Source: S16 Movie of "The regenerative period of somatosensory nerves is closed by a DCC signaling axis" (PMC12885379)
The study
The authors use a laser to cut the centrally-projecting axons of dorsal root ganglion (DRG) neurons in zebrafish larvae at different ages, and test how DCC, cAMP and Rac1 signalling bear on regrowth into the spinal cord and on circuit function.

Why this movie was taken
It is one example from a calcium imaging assay of the sensory circuit. At 3 dpf, DRG #4-11 were axotomized in series; the larva was kept in rp-cAMP (an antagonistic cAMP analogue) for 24 h, then left untreated for 24 h and filmed at 5 dpf (48 h post-injury). NeuroD:Gal4 drives UAS:GCaMP6s (grey here; brighter when calcium rises) in DRG and spinal neurons. By the methods, frames are projections of a 40 µm z-stack; 23°C water is added just before frame 8 and later removed, and 4°C water is added just before frame 16 and stays. 24 frames, 5 s apart, clock 5 to 120 s. Scale bar 10 µm. The caption says a red open circle marks the DRG in the first cold-water frame.

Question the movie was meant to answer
Does GCaMP6s signal change in the DRG and spinal neurons during the recording, in which cells, and when in each?

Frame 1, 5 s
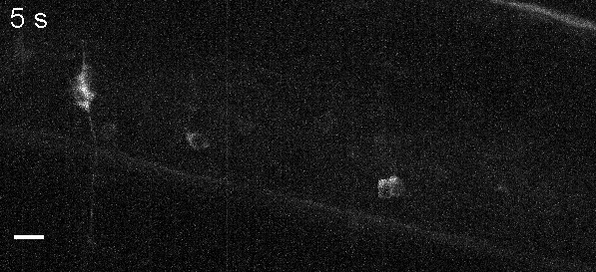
This is a touch and temperature circuit in the larval trunk. A DRG neuron normally sends a peripheral axon toward the skin and a central axon through the dorsal root entry zone into the spinal cord, where it excites spinal neurons. A cold stimulus should depolarise the sensory ending, open voltage-gated calcium channels and brighten GCaMP6s in the soma. A rise in spinal neurons too would suggest that the signal crosses into the cord. Here the central axons were cut at 3 dpf and cAMP signalling was antagonised for the first day, so the experiment asks whether 4°C water activates the DRG and whether spinal neurons follow; 23°C water controls for the disturbance of adding fluid.

No water has been added yet, so this is baseline. A few somata hold modest GCaMP6s signal: a spindle-shaped cell with a short dorsal and a long, thin ventral process, a bipolar form that fits a DRG neuron; a compact, two-lobed cell or pair further along; and a fainter cell between them. Their identities remain provisional until the DRG is marked. The rest of the tissue is dim, with no widespread activity. One frame cannot separate resting calcium from reporter abundance, and it does not show whether any central axon has re-entered the cord.

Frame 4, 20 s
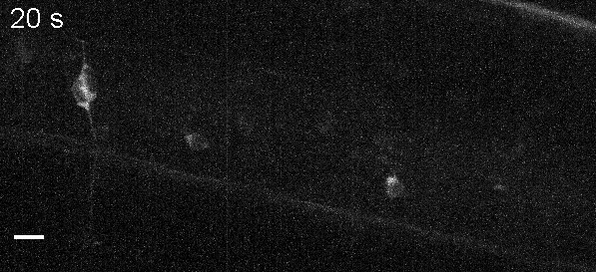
The circuit stays at rest: no soma shows a clear, sustained calcium rise in the 15 s since the first frame, as expected before any water is added. The putative DRG neuron holds a steady GCaMP6s signal in its soma and in both dorsal and ventral processes. The signal is stronger around the edge of the soma than in parts of its interior, probably because GCaMP6s is largely kept out of the nucleus. The fainter cell further along also only flickers.

The one apparent change is in the compact cell, where one lobe is gone by 10 s and a single soma remains at similar brightness to 20 s. I would now correct the "two-lobed cell or pair" to probably one soma, recorded twice in the first projection because the larva shifted between z-slices. A neighbouring cell whose calcium fell within 5 s is possible but less likely, since no dim outline remains. Its loss should not be counted as a response, and the steady frames give a usable baseline.

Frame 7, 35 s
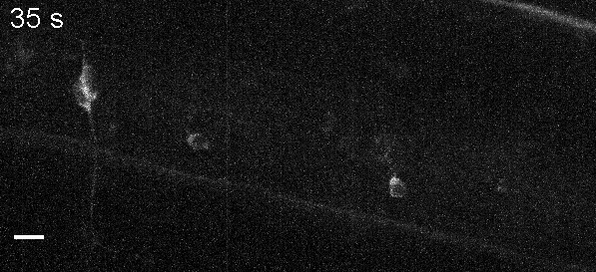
The circuit reaches the end of its baseline without a clear calcium rise in any soma. The putative DRG neuron keeps its GCaMP6s signal within the flicker between neighbouring frames from 20 to 35 s, and the fainter cell between it and the compact cell does too. A low, stable signal probably means that these neurons are at rest or fire too sparsely for one stack every 5 s to catch.

The compact cell now shows a thin, faint process from its dorsal side, at 30 and 35 s, leading toward a dim patch that was already there. It is therefore probably a neuron too, though its class is still open. Its soma shifts and changes outline slightly without clearly brightening, so a small change in larval position probably brought the process into better view. Local calcium entry in the process is possible but unsupported, and growth this fast is unlikely. The 23°C water comes next.

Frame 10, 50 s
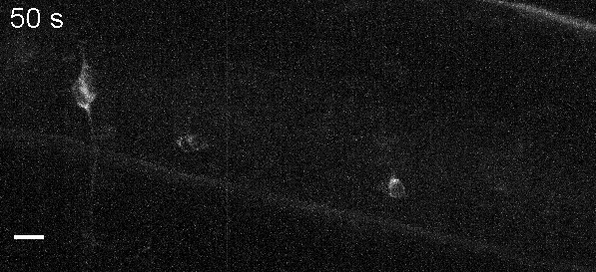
The sensory circuit does not visibly respond to the 23°C water, which arrived just before 40 s. The putative DRG neuron keeps its GCaMP6s signal within baseline flicker in the soma and both processes through 50 s, so neither the fluid movement nor any mild temperature change produced a calcium rise large or long enough to detect at one stack every 5 s. Zebrafish somatosensory neurons can respond to touch in other work, so this is a useful control: a later rise in 4°C water would be harder to put down to the disturbance alone.

The fainter cell looks broader and more ring-like by 50 s, and its position shifts slightly, but it does not brighten. That is probably a small movement of the larva between z-slices, with signal around a dim nucleus. The compact cell's dorsal process fades by 45 to 50 s while its soma stays steady, which supports the earlier reading that its appearance reflected position rather than growth or calcium entry.

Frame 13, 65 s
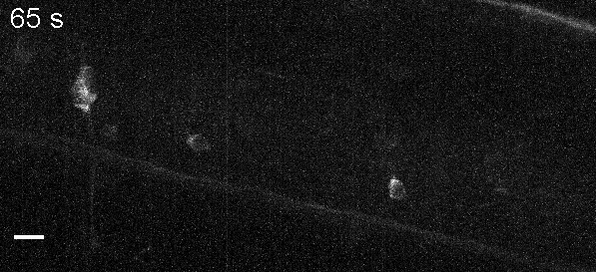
The sensory circuit stays quiet through 65 s, so the 23°C water produces no delayed calcium rise either, some 25 s after it arrived. In the putative DRG neuron, GCaMP6s signal in the soma stays within its earlier range. At 65 s the soma looks blunter and more evenly filled, while the dorsal process and the start of the ventral one fade together. A calcium rise should brighten the soma, and axons do not retract and leave their distant stretch in place within 5 s, so the larva probably moved slightly during the stack.

The fainter cell returns by 55 s to a compact crescent around a dim centre and holds it, which supports movement as the cause of its broad shape at 50 s and cytoplasmic GCaMP6s around a nucleus. The compact cell is steady. A very dim, rounded patch beside the ventral process, probably another weakly labelled cell, comes and goes without a sustained rise.

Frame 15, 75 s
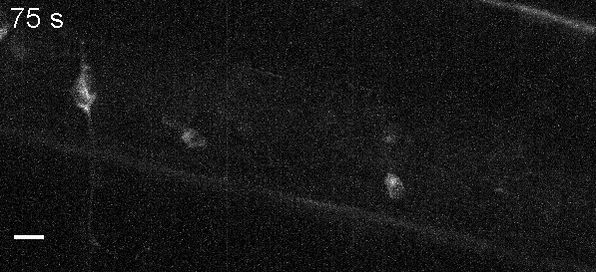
The sensory circuit ends its 23°C period with no clear calcium rise, so the putative DRG neuron goes into the cold test from a low, stable level. Its soma GCaMP6s signal stays in its earlier range through 75 s. The dorsal process and the start of the ventral one are visible again by 70 s, which supports movement rather than retraction at 65 s.

At 75 s the fainter and compact cells both shift slightly and look more evenly filled. The fainter cell shows a short process, so it is probably a neuron too, and a small spot dorsal to the compact cell stands out more. The very dim cell beside the ventral process is lost, and a bright structure appears at the anatomical edge of view beyond the DRG neuron. The larva probably moved or twitched during the stack, perhaps as water was removed, bringing different depths into view. A small calcium rise in these two cells remains possible, but a single shifted frame cannot establish it.

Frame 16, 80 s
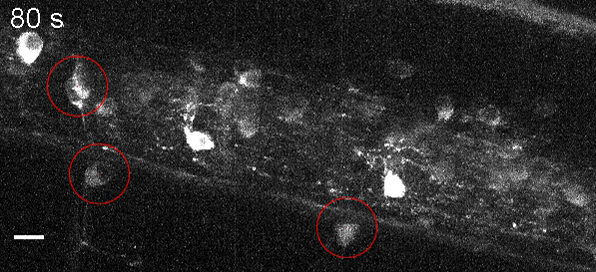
The sensory circuit and the spinal cord both respond within 5 s of the 4°C water. The compact cell and the formerly faint one, both uncircled and so probably spinal neurons, rise from modest GCaMP6s signal to saturation in almost unchanged positions, and so does a third soma dorsal to the spindle-shaped neuron, barely visible before. Calcium also lights dorsal, branching, beaded neurites, while many other spinal somata and scattered puncta in the neuropil appear. Some movement blurs the stack, but displacement alone would not brighten these same somata so much, and 23°C water did nothing comparable.

The circles confirm the spindle-shaped cell as a marked DRG neuron, and its soma signal rises by about a third to a half, most clearly in the band that was already brightest. Two more circled DRG cells, not detectable at rest, appear more ventrally. One lies beside the ventral process, but ventral to the axon tract and about 15 µm from the dim cell noted earlier, so it is probably a different cell. In other larvae with this reporter, most DRG neurons responded to 4°C water and few to 23°C (PMC9207214).

Cold-evoked input through regrown central axons could drive the cord, but DRG and cord rise in one frame and no re-entry is visible. Rohon-Beard, uninjured DRG or descending inputs, or escape-related activity, remain possible.

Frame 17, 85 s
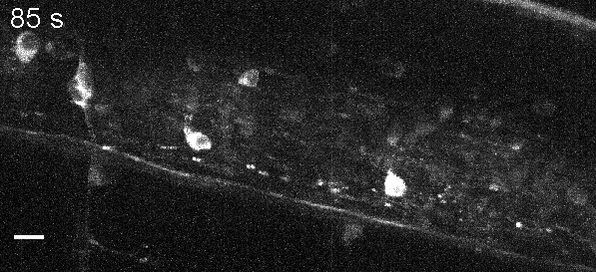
The spinal circuit's burst is already subsiding 5 s later, although the cold water is still there, so cold evoked a brief volley and not firing that lasts as long as the stimulus. GCaMP6s fades from most of the newly lit somata and branching dorsal neurites. The compact cell and the formerly faint one stay bright, the latter with its dorsal neurite still lit. Thin neurites probably clear calcium faster than somata because they have more membrane for their volume, though continued firing could also hold up these somata.

The marked DRG neurons diverge. The spindle-shaped neuron brightens further, to about one and a half times its resting signal, across its soma and with both processes visible, while the two ventral cells dim but remain clear. The spindle-shaped cell therefore probably has a slower or longer calcium response. The larva has moved slightly, and the skin edge is also brighter than at rest, so part of the gain may be optical.

A thin line of axons now lights up within the broad, faint tract along the ventral side of the cord. Calcium entering a few of its axons probably explains this, since the DRG process crossing it shows no matching jump. No central axon can be followed into the cord.

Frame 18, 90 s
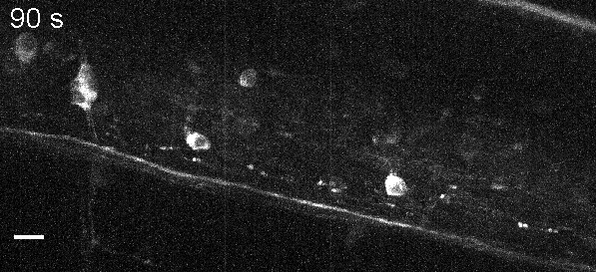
The spinal circuit keeps relaxing although the 4°C water remains, so the response still looks like a brief volley with calcium now being cleared. The formerly faint cell begins to show its dim nucleus again, its dorsal neurite fades, and the compact cell loses its saturated look. Both remain well above baseline 10 s after the peak. GCaMP6s unbinds calcium slowly, so their glow need not mean continued firing. Other spinal somata dim too, while scattered puncta persist.

The spindle-shaped DRG neuron goes the other way, reaching about 1.6 times its resting signal with the same internal pattern, which makes a prolonged calcium response more plausible and argues against general dimming. The two ventral DRG cells fade in step with the cord, close to background, as expected if a brief calcium rise is being cleared.

The ventral tract brightens further into a thin, continuous bundle crossing the DRG neuron's ventral process. It may be the posterior lateral line nerve, whose axons neuroD reporters label in other work (PMC3780720), or long axons at the ventral edge of the cord. Its signal climbs while the cord's falls and nearby cells hardly move, so it probably reports calcium in these axons, peaking later than in the somata; a depth shift may add to it.

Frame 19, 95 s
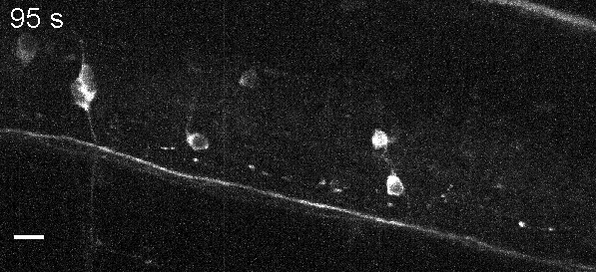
One spinal neuron probably fires late while the rest of the cord recovers. A rounded soma just dorsal to the compact cell goes from faint patches at 90 s to bright, evenly filled GCaMP6s at 95 s, about 15 s after the first cold-water frame. It lies near the dim patch that the compact cell's dorsal process led toward, and a thin neurite now spans the two, though this does not show a synapse. A second copy of the compact cell made by movement is unlikely, because neighbouring cells and the ventral tract stay single and in place. A small depth shift could still have revealed the soma.

Elsewhere in the cord calcium keeps falling: the formerly faint cell is a dimmer ring, the compact cell shows a clear dim nucleus, and most puncta fade. The ventral tract is an exception and holds its high signal, so its axons still follow a later course than the somata. The spindle-shaped DRG neuron also stays about 1.6 times brighter than at rest, with a sharper dorsal process; whether that process enters the cord is unresolved. The late spinal rise could reflect delayed network drive, the lasting DRG signal or spontaneous firing, so it does not by itself show DRG input.

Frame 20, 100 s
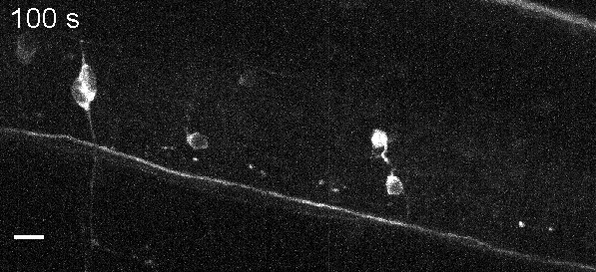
The late-firing spinal neuron holds its high calcium for a second frame, so its rise looks sustained rather than a flicker. GCaMP6s remains bright in its soma and now fills the neurite toward the compact cell, making it continuous and kinked, while the compact cell itself dims. That opposite change argues against a simple depth shift and suggests that much of this neurite belongs to the late cell, although at 30 to 35 s I assigned a process here to the compact cell. Whether the two are synaptically connected remains open.

The rest of the cord keeps recovering: the formerly faint cell is a thinner, dimmer ring, and most puncta fade.

The spindle-shaped DRG neuron reaches its strongest signal so far, about 1.8 times rest, 20 s after the first cold-water frame, with both processes visible. Spinal somata have lost most of their rise by now, so slow reporter decay alone is a poor explanation, and prolonged firing or slow calcium clearance in this cell is likely, although a small depth change may contribute. Its soma shows two dim ovals separated by a bright band, possibly two nuclei, so this may be two adjoining DRG neurons. No re-entry into the cord can be traced.

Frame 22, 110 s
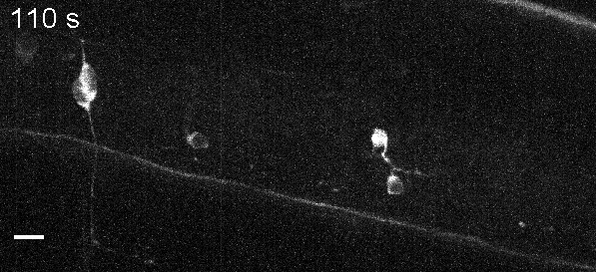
The late-firing spinal neuron stays active while its neighbours recover: its soma has held bright GCaMP6s signal since 95 s. The first responders dimmed markedly over a similar span, so slow reporter decay is a poor explanation and repeated firing is probable, though near-saturation could hide a small decline.

Its neurite now shows a continuation, faint at 105 s and clearer at 110 s, that bends just dorsal to the compact cell and runs on along the cord. It is too fast for growth, so either calcium filled an existing branch or a depth shift exposed it. This corrects the picture of a link between two cells: the late cell's neurite probably passes the compact cell, whose own short process reaches the bend.

The formerly faint cell is back to a dim crescent. The spindle-shaped DRG neuron still holds about 1.7 times its resting signal, and its ventral process stays clear. The ventral tract meanwhile loses much of its signal and most puncta fade. Because that process crosses the tract and does not fade with it, calcium clearance in the tract's axons explains this better than a change of depth. No central axon can be traced into the cord.

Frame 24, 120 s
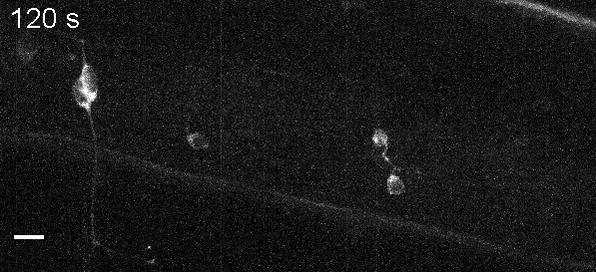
The late spinal neuron is now recovering: its soma is slightly dimmer at 115 s and clearly less filled at 120 s, though still well above rest, with GCaMP6s fading from its neurite and the continuation along the cord. Firing has probably slowed or stopped, letting pumps clear calcium. The adjacent compact cell holds its signal, so a depth shift is a weaker explanation. The formerly faint cell stays a dim crescent, and the ventral tract returns to its broad, faint resting look.

The spindle-shaped DRG neuron, or adjoining pair, remains about 1.6 times brighter than at rest 40 s after the first cold-water frame, with the same internal pattern. Prolonged calcium elevation is therefore probable. Some lasting change of depth may add to it, because the skin edge also stays brighter and the dim cell beside the ventral process has not reappeared.

Overall, 4°C water was followed by a brief, widespread spinal response with one delayed neuron, a brief rise in the two ventral DRG cells, and a smaller but lasting rise in the spindle-shaped one. DRG and cord both respond, but this movie does not show that regrown DRG axons drove the cord.

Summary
DRG neurons carry touch and temperature signals from the skin through a central axon into the spinal cord, where they excite spinal neurons. Here those axons were cut 48 h earlier. From 5 to 75 s, including the 23°C water that arrived just before 40 s, the circuit showed no clear calcium rise, although three somata held visible GCaMP6s signal and the larva shifted slightly. At 80 s, the first frame in 4°C water, many probable spinal somata and beaded neurites lit up and three of the somata saturated. All three circled DRG cells brightened in the same frame: two ventral ones from undetectable to clear, and the spindle-shaped one, perhaps an adjoining pair, by a third to a half. The burst was already fading at 85 s in most neurites, and the strongest somata neared baseline over about 30 s. The ventral DRG cells faded with the cord, while the spindle-shaped one climbed to about 1.8 times rest at 100 s and was still about 1.6 times at 120 s. A late spinal neuron was bright from 95 to 115 s and weaker at 120 s.

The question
Yes, in both. Spinal neurons are quiet from 5 to 75 s, many rise at 80 s, and one more rises at 95 s. The three circled DRG cells also rise at 80 s: the two ventral ones fall close to background by 90 s, and the spindle-shaped one stays up to the end. Its rise is far outside its baseline scatter and keeps the same soma pattern, but the skin edge also stays brighter, so a depth change may account for part of it. In the matched uninjured movie the DRG and cord also rise together in the first cold frame. DRG and spinal signals rise in the same 5 s frame here, so their order is unknown, and no central axon can be traced into the cord. The movie therefore does not show that regrown DRG axons drove the response.

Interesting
1. One spinal neuron brightens about 15 s after the burst appears and stays bright while the first responders fade. This could be delayed network drive or spontaneous firing. I am fairly confident of the rise and unsure of its cause. Repeated cold trials with faster imaging would show whether it is time-locked to the stimulus.

2. The ventral tract, possibly the posterior lateral line nerve, brightens into a thin line from 85 s, peaks at 90 to 100 s and is faint again by 120 s, while nearby cells barely move and the DRG process crossing it does not follow. Calcium activity in its axons, perhaps related to swimming or water flow, is more likely than a depth shift alone. A calcium-insensitive red reporter and lateral line ablation would separate these.

3. The circled DRG cells differ in duration: the two ventral ones, about 85 µm apart and so perhaps in adjacent segments, brighten briefly, while the spindle-shaped one stays up for 40 s. A slowly decaying DRG signal also appears in the uninjured movie, so injury need not be the cause. Thermal subtype, calcium buffering or focus could explain it; my confidence is low. Single-cell imaging with a calcium-insensitive reference, followed by staining for cold channels, would test it.

